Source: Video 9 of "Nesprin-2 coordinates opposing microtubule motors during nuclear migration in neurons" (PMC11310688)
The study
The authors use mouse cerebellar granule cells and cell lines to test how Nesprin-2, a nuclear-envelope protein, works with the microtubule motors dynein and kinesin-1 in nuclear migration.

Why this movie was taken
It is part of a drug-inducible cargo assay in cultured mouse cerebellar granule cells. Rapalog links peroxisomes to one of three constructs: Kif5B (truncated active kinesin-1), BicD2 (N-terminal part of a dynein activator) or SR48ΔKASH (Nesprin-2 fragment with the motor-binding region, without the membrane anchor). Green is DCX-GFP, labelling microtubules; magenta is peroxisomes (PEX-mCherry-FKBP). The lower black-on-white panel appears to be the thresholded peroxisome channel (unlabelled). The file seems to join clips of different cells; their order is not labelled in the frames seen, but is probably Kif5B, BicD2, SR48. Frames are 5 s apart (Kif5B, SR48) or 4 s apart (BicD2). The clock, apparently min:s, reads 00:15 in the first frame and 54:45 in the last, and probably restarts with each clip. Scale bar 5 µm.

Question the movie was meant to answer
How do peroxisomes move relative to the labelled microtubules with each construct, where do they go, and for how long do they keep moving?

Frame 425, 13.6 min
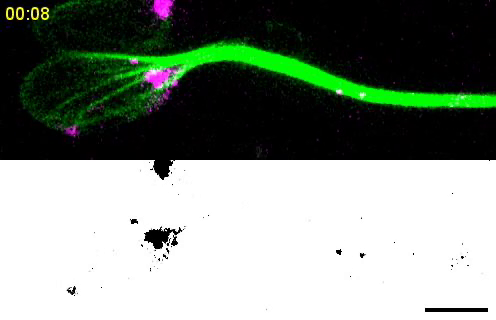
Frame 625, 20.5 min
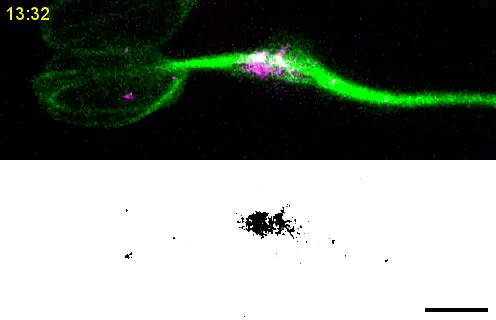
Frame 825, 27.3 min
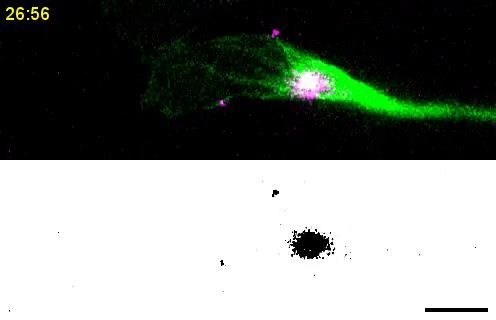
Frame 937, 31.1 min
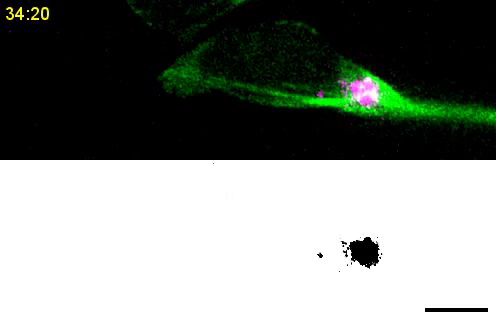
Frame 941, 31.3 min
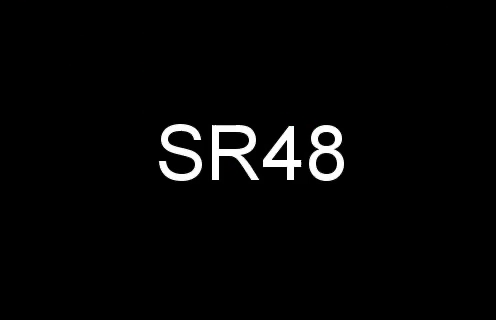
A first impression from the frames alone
Dynein-adaptor cargo leaves the nucleus forward, and the nucleus follows several minutes later. Seen: most peroxisomes leave the nuclear front for the leading process, with the main departure at about 09:08-10:32 and a leading edge near 0.1 µm/s. They regather 8-9 µm ahead while the nuclear rear gains only 1-1.5 µm; the nucleus closes the gap at 18:20-26:56. Known: BicD2 activates minus-end-directed dynein, so a plus-end-out process would predict movement toward the nucleus. In other work the centrosome moves into a forward dilation before the nucleus [PMC5331215]. Inference: minus ends are focused ahead of the nucleus, or a moving centrosome or flowing cytoplasm carries the mass. The step is about ten times the average centrosome speed reported there, which favours transport. This cargo could act as a live readout of where dynein would pull a nucleus.

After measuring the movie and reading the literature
Dynein-linked cargo moved ahead before one nucleus
In one of the two migrating mouse neurons examined, organelles linked to the motor dynein streamed about 8 µm ahead of the nucleus and regathered there, and the cell body caught up about ten minutes later, in the order already known for the Golgi and centrosome.

What was not tested comes first. The clip has no centrosome, nuclear or polarity marker, no dynein block and no inert organelle, and the one repeat test failed: in Video 8's BicD2 cell the mass never leaves the nuclear front (0 of 1). The claim therefore covers one event in one of two cells.

That event is real. In Video 9's BicD2 cell, peroxisomes tied to activated dynein sit at the nuclear front for about nine minutes, stream into the leading process and regather about 8 µm ahead of the nucleus. The front's largest one-minute change is 4.9 µm, against at most 2.5 µm elsewhere in the clip. The cell rear gains about 1 µm by 18 min and 9 µm by 27 min. Half-times run cargo 10.7, microtubule-label widening 11.5, cell rear 20.9 min, and hold across thresholds. There is no cut.

The pattern suggests how. Cargo spread doubled, 3.6 to 7.5 µm, then fell to 3.0 µm. Tails went forward and vanished before the main departure, and overshoots did not persist. Separate cargoes travelling to a displaced collecting point fit this better than a clump glued to a sliding structure. I infer, at about 60%, that the minus-end focus moved ahead and dynein gathered cargo there. A focus ahead of the nucleus also removes the first reader's puzzle about polarity.

Several measurements weaken this. The front speed, 0.095 µm/s, halves to 0.048 with a wider window. The median, 0.028 µm/s, is less than twice the fastest wild-type microtubule advance in Fig. 7E, by eye, so 'ten times faster' does not establish transport. Spread also rises near 19 and 22.7 min without a new departure. Passive carriage and flow remain possible.

The paper shows the endpoint, BicD2 cargo at the centrosome (Fig. S5A), and wild-type nucleus-centrosome distances long enough to allow this gap (Fig. S2G). Fig. 6E is this cell, but jumps from 8.3 min, when the tail is visible, to 31.7 min. The step is not plotted.

The nearest work is PMC4289176: in the same neurons the Golgi and cilium enter a dilation before the nucleus. What is left as new is one example with recruited dynein cargo and its timing. Labelling centrosome, nucleus and cargo together, with dynein blocked before departure, would decide the cause.

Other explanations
1. Carriage on forward-moving microtubules or actin, or with the centrosome (about 22% as main cause). For: the paper argues for it and its microtubule mean is 0.62 µm/min; the median cargo speed is less than twice the fastest wild-type cells (by eye). Against: spread doubles then recovers, and overshoots do not persist.
2. Bulk flow into the dilation, e.g. myosin-driven (about 12%). For: Golgi entry in these neurons needs myosin II. Against: DCX widening lags the cargo at every threshold and some peroxisomes stay by the nucleus. DCX width is a poor volume measure and no inert organelle exists here, so this is not excluded.
3. Minus-end-out microtubules throughout the leading process (about 4%). Against: in Video 8 cargo ahead moves back to the nuclear front and Kif5B cargo goes to the tip (Fig. 6A); these are other cells.
4. Splice, drift or focus (under 2%). Against: checks.

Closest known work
Nearest: PMC4289176 (opened): in migrating CGNs the Golgi and primary cilium enter a leading-process dilation before the nucleus; Golgi translocation needs myosin II and F-actin. Same neuron type, order and place; differs in cargo (native Golgi) and in the lack of a recruited dynein cargo.
PMC5331215 (opened): two-stroke cycle in CGNs; microtubules 0.011 µm/s, nearly identical to the centrosome.
PMC7362644 (opened): cortical neurons, centrosome departs first, nucleus catches up; a BICD2 truncation blocks the second step.
PMC11310688 (source, opened): endpoint at the centrosome shown, the step skipped.
Left as new: one event in which BicD2-recruited peroxisomes make the same step, with its timing and the disband-and-regather pattern. Six searches found no other paper following such cargo through nucleokinesis.

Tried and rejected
- Video 8 as a repeat: failed; the mass never separates, even during a forward step.
- Front speed as proof of motor transport: weakened, 0.095 down to 0.048 µm/s with window.
- DCX widening as a threshold effect of changing brightness: rejected, half-time 11.5 at four thresholds and 12.1 by half-maximum width. It still measures DCX, not volume.
- Disbanding as unique to departure: rejected, spread also rises at about 19 and 22.7 min.
- Neighbouring cell: its mass leaves the crop at about 13 min.
- Automatic nuclear front: not pursued, no nuclear dye.

